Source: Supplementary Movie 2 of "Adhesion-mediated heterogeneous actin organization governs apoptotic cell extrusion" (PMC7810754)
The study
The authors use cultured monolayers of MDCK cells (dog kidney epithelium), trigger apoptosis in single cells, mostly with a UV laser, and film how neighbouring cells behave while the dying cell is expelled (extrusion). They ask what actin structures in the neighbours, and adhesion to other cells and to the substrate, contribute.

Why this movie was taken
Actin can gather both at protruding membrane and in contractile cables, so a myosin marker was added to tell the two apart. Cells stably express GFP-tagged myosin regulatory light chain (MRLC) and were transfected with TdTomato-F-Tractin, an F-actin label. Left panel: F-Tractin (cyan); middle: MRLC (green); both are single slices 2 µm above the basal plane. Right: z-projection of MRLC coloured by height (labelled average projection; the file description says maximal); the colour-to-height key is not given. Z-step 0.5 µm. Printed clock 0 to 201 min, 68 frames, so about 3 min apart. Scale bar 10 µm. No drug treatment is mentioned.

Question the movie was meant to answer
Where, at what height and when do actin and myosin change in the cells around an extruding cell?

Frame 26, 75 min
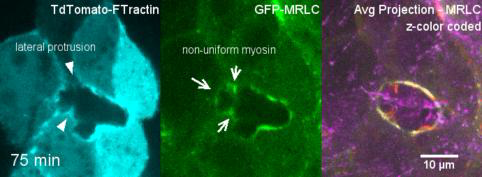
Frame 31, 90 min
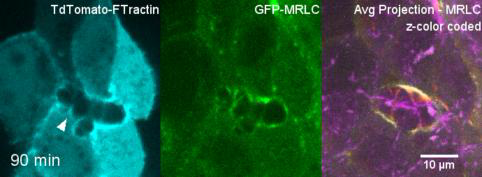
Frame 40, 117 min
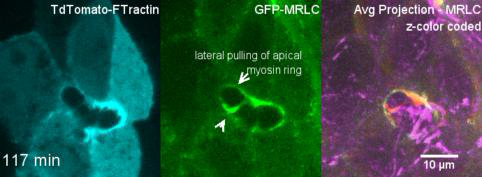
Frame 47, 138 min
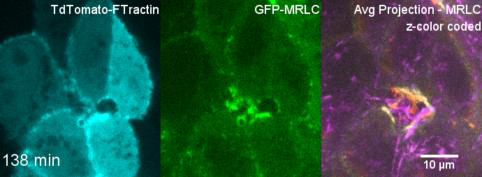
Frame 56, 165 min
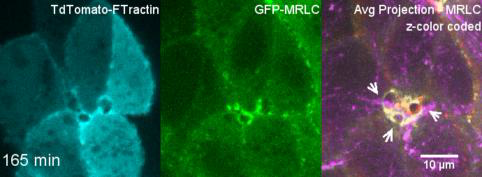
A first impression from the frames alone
Two neighbours build one thick F-actin, MRLC-poor cuff that closes on a lobe, then vanishes as the lobe widens. Seen: from about 105 min F-actin thickens in both right-hand neighbours as one continuous crescent, with a ragged inner edge at 117 min. It forms a full ring by 123 min and is gone by 132 min. The lobe is smallest while the ring is thick (about 9 µm²) and widens after it is lost (about 16, later 23 µm²). MRLC is thin at first and joins later. Established: Arp2/3 networks can push on curved surfaces, as in phagocytic cups. Inference: a pushing collar, coordinated across a cell border, may compress the corpse like a cup shared by two cells, which neither a basal lamellipodium nor a purse-string describes. The nearly simultaneous start in two cells suggests a shared trigger, such as contact, stretch or a signal from the corpse.

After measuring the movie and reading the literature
Brief actin collar around a dying cell's lobe
In one filmed event, neighbours on one side of a dying cell thicken their actin into a collar up to about 3 µm wide around one lobe of it, and the upper part fades within about 25 minutes; the authors themselves mark this structure as a "lateral protrusion".

This rests on one collar in one extrusion. Three tests the larger claim needs could not be run: F-actin stacks, Arp2/3 imaging and cutting the collar. Two that could be run went against it. Myosin does not clearly follow actin at any lag from -9 to +12 min. A simulated hole of fixed size beside a saturated rim appears to shrink about as much as the lobe does, so the small lobe area is not evidence of squeezing. Only the half-maximum edge keeps a modest dip and rebound, about 40%.

What is seen: between about 105 and 129 min, neighbours thicken their F-actin round the right-hand lobe. The corpse carries no visible label, so this is neighbour actin. In the upper arc the ratio to cytoplasm rises from 1.37 to 1.93 and the band from 1.1 to about 3 µm; by 132 min both are back to 1.35 and 1.25 µm, and moving the measuring centre hardly changes this. Focus elsewhere is steady.

Parts of the first reading need narrowing. The lower arc keeps its actin to at least 147 min. Myosin was on both arcs, at about 2.5 times cytoplasm, before the collar; it fell in the upper arc, dipped in the lower arc to 120 min, and rose there at 123 together with actin. The upper crescent also overlies a dim third cell, so 'two neighbours' is not secure. A shared trigger rests on one 3-min interval.

The authors already mark the structure. Their 'lateral protrusion' arrowheads sit on it at 120 min, and their description says such protrusions precede lower-plane myosin and split the ring (text). Figs 1, 2, 3 and 9 were opened; Fig. 3 shows tilted, partitioned rings, so a tilted ring crossing the plane remains a rival. Supplementary Fig. 6, which shows this experiment, was not available.

In other films, two of four opened show an actin ring of partial likeness: Movie 1 and the mutant L344P part of Movie 3. Neither has myosin, the same plane or a shared border; Movies 4 and 9 show none in sampled frames.

Beyond the source, the nearest opened papers are macrophage target squeezing and zebrafish epithelial cups and pushing arms. This lobe is not swallowed; it stays between the cells until about 168 min.

Verdict: a real structure, partly misdescribed and already reported as lateral protrusion. What is left as new is descriptive detail from a single case; mechanism is untested.

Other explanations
1. Tilted actomyosin ring passing through the 2 µm plane, about 14%. For: tilted, partitioned rings are the paper's own result; myosin was there beforehand; the lower arc is MRLC-rich; no lag between actin and myosin. Against: upper-arc F-actin widens while MRLC falls. Test needed, cannot be run: F-actin stack.
2. Phagocytic-cup-like collar shared by cells, or actin coat on an enclosed fragment, about 12%. For: closed ring; actin rings around small inclusions in a neighbour at 150 min; two macrophages can deform one target. Against: the lobe is not swallowed and stays between cells until about 168 min; squeezing not demonstrated.
3. Basal lamellipodium rising through the plane: part of the best reading ('lateral-basal'), not separable here.
4. Focus, gain or saturation making the whole collar, under 4%: sharpness flat. Glare can, however, make most of the apparent lobe dip.
5. Shared trigger: both arcs rise in the same 3-min interval at 105 min (1.37 to 1.53; 1.31 to 1.41). One event; chance, a shared intensity dip or one cell spreading along the border are not excluded.

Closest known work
Nearest: PMC7810754, the source (opened): same collar, called lateral protrusion. Left as new: only descriptive details of one event (continuity round the lobe, one-sided loss, myosin already present). PMC8585483 (opened): macrophage cups squeeze targets through Arp2/3 actin with myosin-II helping closure; two macrophages can share a target; differs in cell type and uptake. PMC13522565 (opened): zebrafish epithelial cups and 'epithelial arms' that push apoptotic targets by actin polymerisation; differs in being engulfment in embryos. PMC5897098 (abstract only): F-actin cuff on unfinished phagosomes round fungal hyphae. Other searches found nothing closer.

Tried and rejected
Half-cytoplasm segmentation leaked. First fixed-centre rays failed for the lower arc before 120 min and were replaced. MRLC lobe area failed. MRLC texture as focus test was spoilt by printed arrows. Focus shift as the cause was rejected. Myosin lagging F-actin: not supported. Lobe compression: not supported, glare alone can give a dip of similar size. Supplementary Fig. 6: unavailable.

